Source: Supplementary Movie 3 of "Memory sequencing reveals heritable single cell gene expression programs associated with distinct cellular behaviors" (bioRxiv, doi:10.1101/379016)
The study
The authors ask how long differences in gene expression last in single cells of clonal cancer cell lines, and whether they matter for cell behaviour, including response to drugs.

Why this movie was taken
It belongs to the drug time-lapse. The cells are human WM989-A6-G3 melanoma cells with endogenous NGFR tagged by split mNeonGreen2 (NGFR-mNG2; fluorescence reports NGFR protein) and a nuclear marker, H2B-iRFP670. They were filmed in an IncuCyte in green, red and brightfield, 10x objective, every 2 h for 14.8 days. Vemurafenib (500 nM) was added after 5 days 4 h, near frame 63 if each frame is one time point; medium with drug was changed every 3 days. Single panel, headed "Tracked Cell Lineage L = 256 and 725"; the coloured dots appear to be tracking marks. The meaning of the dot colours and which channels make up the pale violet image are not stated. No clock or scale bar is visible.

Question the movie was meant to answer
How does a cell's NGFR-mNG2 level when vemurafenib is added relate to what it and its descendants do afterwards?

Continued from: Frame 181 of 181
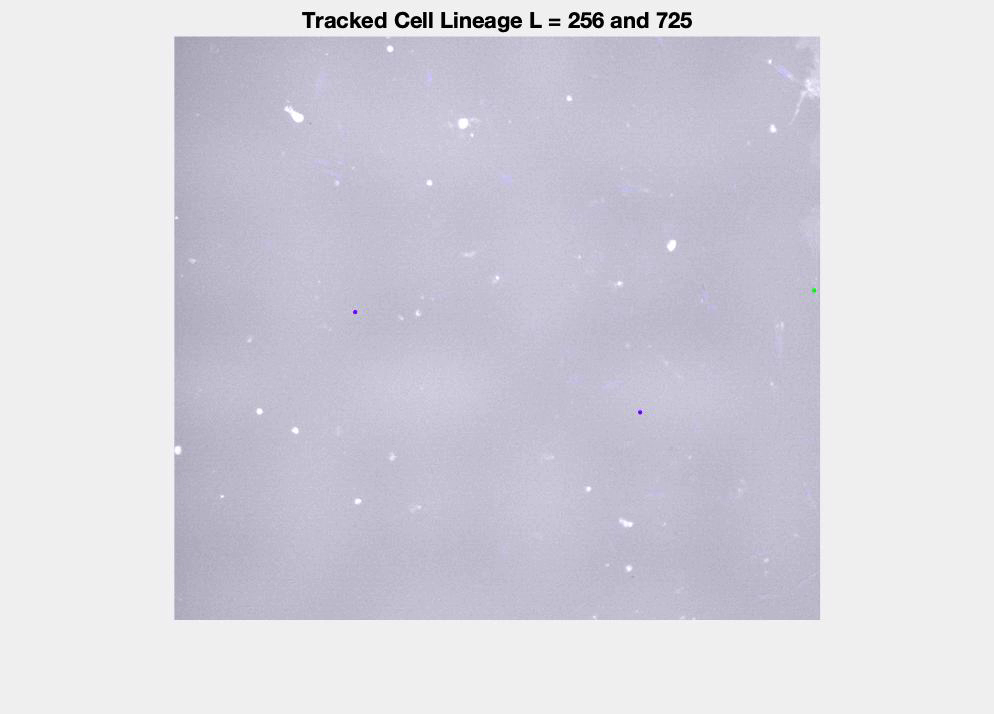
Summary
WM989 melanoma cells are driven by BRAF-MEK-ERK signalling, and vemurafenib should cut that drive and stop division. In this sparse clone, two touching untracked cells, probably sisters, became strongly NGFR-positive without drug between about 18 and 38 h (frames 10–20), assuming the bright signal is NGFR-mNG2. The state passed through a division at 74–78 h (frames 38–40), but one bright daughter probably divided again near 104 h (frame 53) into two much dimmer cells. Two low-signal tracked families kept dividing, reaching five and four marks by about 172 h (frame 87). No convincing tracked division followed for nearly eight days, which suggests cytostasis. Abrupt rearrangements at frames 71, 106 and 156 (140, 210 and 310 h) look like fluid exchanges; the first is a better candidate for drug arrival than the nominal 124 h, where nothing changed. Untracked cells brightened after it, at 144–154 h (frames 73–78), possibly as an adaptive response, but the exchange at frame 106 removed them. At 360 h the families held one and two marks, a small rounded body remained of the original NGFR-high cell, and a spread, branched positive cell had appeared at the dish edge.

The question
Partly. Both tracked families lacked obvious NGFR signal near drug addition (frames 62–78). They completed a few divisions by frame 87, then added none; marks fell from nine to three by frame 181, but single-frame dropouts (137, 160, 163) show that a lost mark is not proof of death. When marks drop out, little or no cell is visible beneath, so NGFR was low or absent. The untracked NGFR-high cell kept its signal but rounded up, lost about two thirds of its bright area at the frame 106 exchange, and showed no convincing division under drug. With no tracked NGFR-high family, this movie shows a probable NGFR-low outcome. In a companion movie from the same study, with the same spacing of disturbances, two tracked NGFR-positive families stayed spread and adherent and still divided late, for example by frames 155 and 166. That contrast fits NGFR-high cells being more able to proliferate in drug, but four families cannot establish it, and the bright cells here did not thrive.

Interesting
First, untracked cells gained NGFR signal four- to twelvefold within about 12 h (frames 72–78), while the already bright cell changed little. This could be drug-induced NGFR, separate from the state present before treatment. In other BRAF-mutant melanoma work, inhibitor induced NGFR, yet cells that resumed cycling had less NGFR protein than those that stayed arrested [PMC7979728]. Confidence is moderate for the rise and low for its cause, since these cells had just been through an exchange. Untreated controls with identical medium changes, plus NGFR RNA imaging, would test it.

Second, relatives of the first NGFR-high pair diverged before the first exchange: one daughter brightened while the other probably divided and dimmed (frames 53–66). The state may be inherited but easily lost. I am moderately confident; tracking H2B and NGFR-mNG2 separately in these sisters would settle it.

Third, tracked cells kept crawling without dividing, notably at frames 109–125. Drug arrest may spare the migration machinery. Confidence is moderate, because tracking jitter contributes. A FUCCI cell-cycle reporter with an ERK biosensor, followed by drug withdrawal, would show whether the arrest is in G1 and reversible.

